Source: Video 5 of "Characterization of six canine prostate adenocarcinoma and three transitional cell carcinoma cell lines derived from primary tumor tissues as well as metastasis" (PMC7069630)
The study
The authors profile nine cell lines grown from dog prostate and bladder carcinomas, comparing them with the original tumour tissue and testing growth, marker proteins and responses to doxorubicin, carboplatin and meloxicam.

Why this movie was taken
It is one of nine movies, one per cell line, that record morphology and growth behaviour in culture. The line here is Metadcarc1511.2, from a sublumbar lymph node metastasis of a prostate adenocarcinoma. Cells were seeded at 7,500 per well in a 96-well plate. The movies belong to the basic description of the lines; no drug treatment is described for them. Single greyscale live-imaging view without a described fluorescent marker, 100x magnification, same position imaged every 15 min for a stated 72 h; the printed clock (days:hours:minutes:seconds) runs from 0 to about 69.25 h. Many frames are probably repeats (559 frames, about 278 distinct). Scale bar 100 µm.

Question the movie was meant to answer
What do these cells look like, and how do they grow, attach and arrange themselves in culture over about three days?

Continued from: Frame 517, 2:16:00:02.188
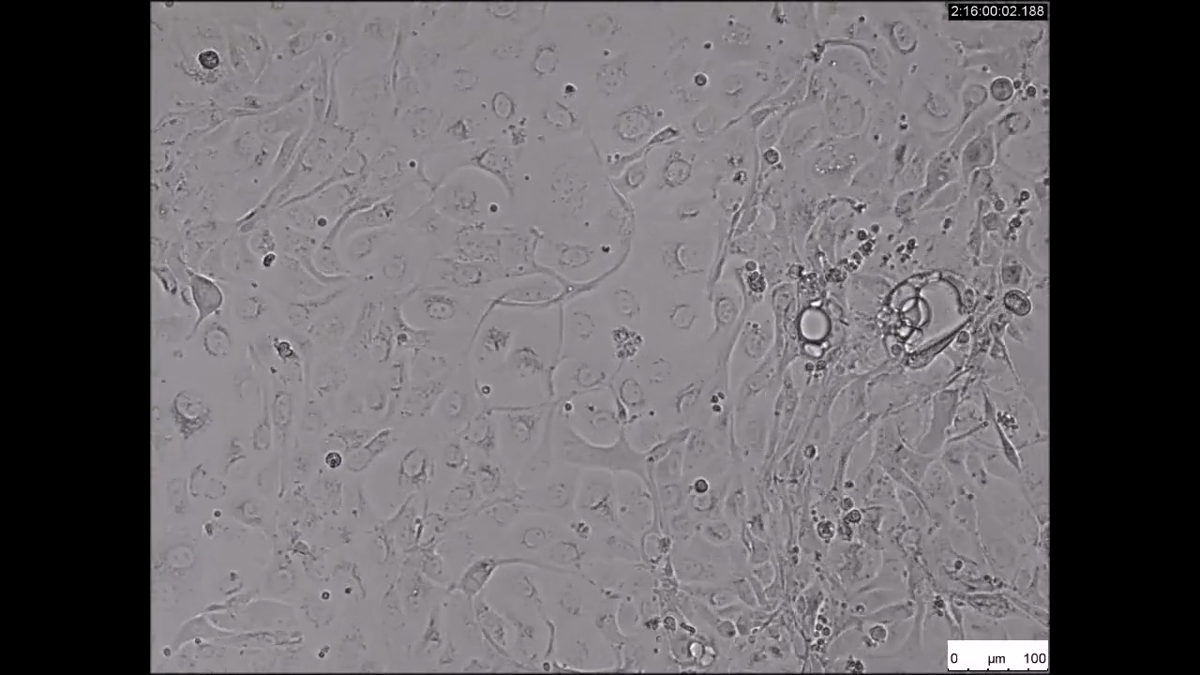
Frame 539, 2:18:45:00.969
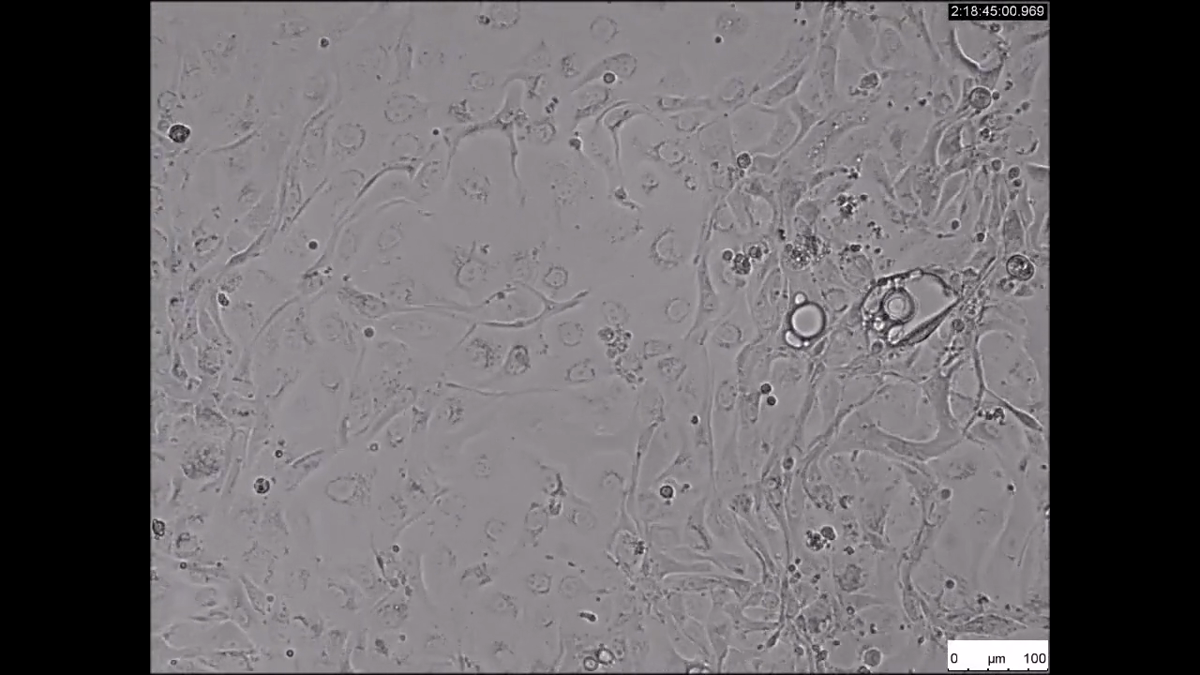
The tissue is pulling harder on the spoked compartment while flat cells elsewhere lose their links. Its outer wall is drawn into a point where elongated cells attach by about 65 h 15, and its main chamber becomes an angular space. A thick-walled circle about 35 µm across stays round inside, with a second ring by 66 h 45, so the sealed inner compartment probably keeps its own pressure. The neighbouring round ring barely changes.

Below, a pale, broad cell or fused-looking group withdraws into a wide arch with branches from 65 h 15, opening rounded windows; contraction between few adhesions would do this.

The central strand I described as continuous was a brief contact or overlap: by about 65 h 15 it has parted, leaving the upper cell retracting into a hook and the lower one with a free tip. Lower in the flat layer, a contracted cell with a bar across it probably divides at 64 h 30, one half darker and one pale.

Above the round ring, the vacuolated clump loosens into beads, again favouring death. Outward flow on the sparse side continues, carrying dark bodies roughly 90 µm.

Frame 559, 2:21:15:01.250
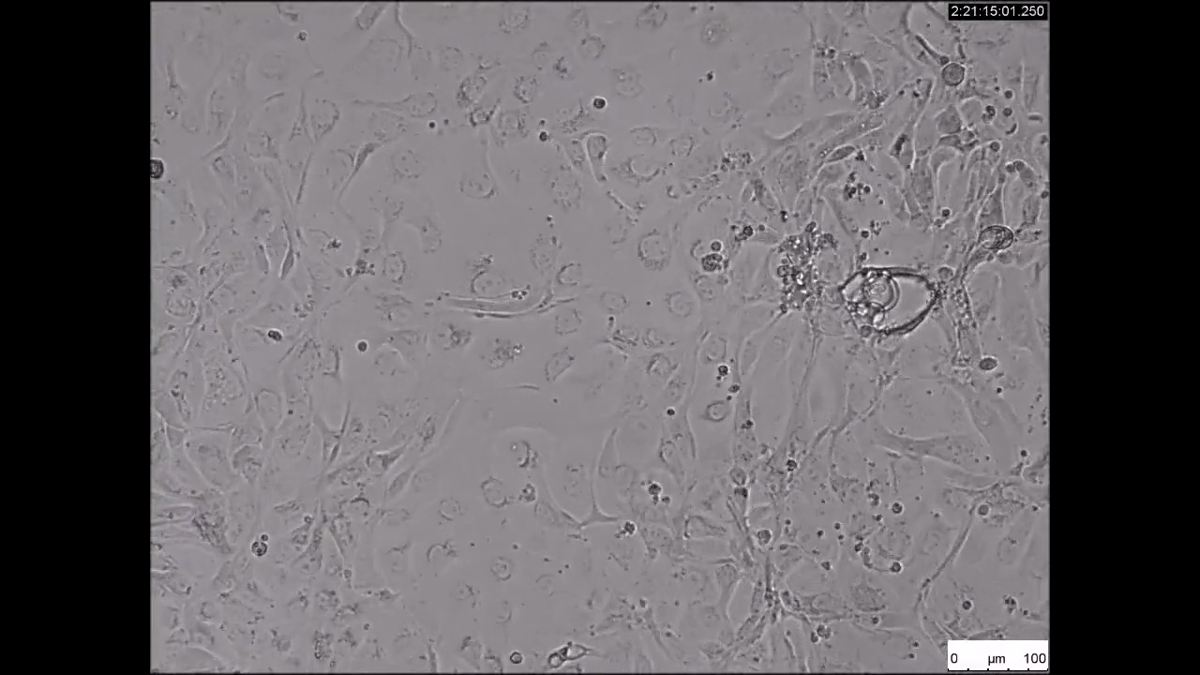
The round compartment finally fails, ending as clustered vesicles like the earlier collapses. It stays round until about 67 h 30, narrows to a smaller oval by 68 h 45, and within the next half hour its clear interior is gone. The granular clump above stretches down toward it beforehand, and by 69 h 15 one beaded mass covers the site. Slow leakage followed by wall rupture would fit, with pulling or squeezing by adjoining cells as a possible trigger. The spoked neighbour keeps its outer wall while its inner partitions shift, so failure again stays local.

Below it, the arched group loses its taut side process between 68 h 15 and 68 h 45 and flattens, probably relaxing after detachment. In the lower crowd, spindle cells gather into a star-shaped focus, suggesting a new contractile centre.

The recording ends with a mobile layer of flat and spindle cells, loosely coherent and still rearranging. Migration, influx and repeated division together explain its filling, while death and exit at the edges offset part of the gain.

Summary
These untreated carcinoma cells fill space by crawling and by dividing, and weak, changeable contacts let neighbours slide, align and part. At time zero they form sparse, loose groups of very flat and spindle-shaped cells. More than thirty divisions can be followed, most in the first day, some through a full sphere and others while the cell stays spread or spindle-shaped. By about 17 h the cells form an evenly spaced layer, and migration closes the lower gap by 24 h. From about 28 h a dense crowd flows in at roughly 30 µm/h, the whole layer drifts the same way, and spindle cells stretch into bands.

From 40 h 30 the crowd brings in large clear rings, and elongated cells form a cord around them, probably through actomyosin contraction with crowd pushing as an alternative. The cord splits, loses attachments and closes again between about 50 and 55 h. The rings empty, repartition and refill separately; one collapses into vesicles by 69 h 15, while its neighbour keeps its outer wall. Dying cells and remains accumulate, yet the layer stays mobile to the end.

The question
The movie largely answers it. Morphology and arrangement are clear: flat, granular cells coexist with spindle cells, moving from sparse groups (0 h) to a loose, nearly continuous layer (34 h 45) with strands, cords and ringed compartments (51 h 15, 58 h 45). At 69 h 15 the layer is still rearranging rather than forming compact epithelial islands.

Attachment is only partly shown, because most cells had settled before imaging; later spreading, retraction and detachment are visible. Growth is visible but not cleanly measured. Cell bodies in the field roughly double by 17 h and level off after about 35 h, with divisions seen from 1 h 15 to about 64 h 30. Cells also enter, leave and die, so one position gives no doubling time. Not every round cell is mitotic: some stay undivided for hours or bleb.

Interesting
First, the clear compartments behave as separately sealed, fluid-filled spaces (48–69 h). They could be lumens, from residual glandular secretion, or giant vacuoles; several early ones ended in blebbed debris. I am fairly confident of the separate behaviour, but not of the identity. Confocal stacks with membrane dye, ZO-1 and LAMP1 staining, and a dextran tracer would help.

Second, elongated cells converge on the rings and form cords, suggesting collective tension (40–63 h). Confidence is moderate, since crowd flow also aligns cells. Laser cutting, traction force microscopy and myosin inhibition could separate pulling from pushing.

Third, one very flat cell held a metaphase-like plate from about 47 h and divided only at 55 h, while others went from plate to two daughters in about half an hour. Flattening is known to prolong mitotic arrest (PMC7423972), but abnormal chromosomes are another explanation. The delay is fairly certain, its cause is not; a DNA label with spindle imaging would test it.

Fourth, cells exchange flat and spindle forms: the beaded remnant respread by 47 h 15, and a rounded cell regained processes by 64 h. This could be simple adhesion turnover or partial epithelial–mesenchymal plasticity. Single-cell tracking followed by E-cadherin and vimentin staining would test it.

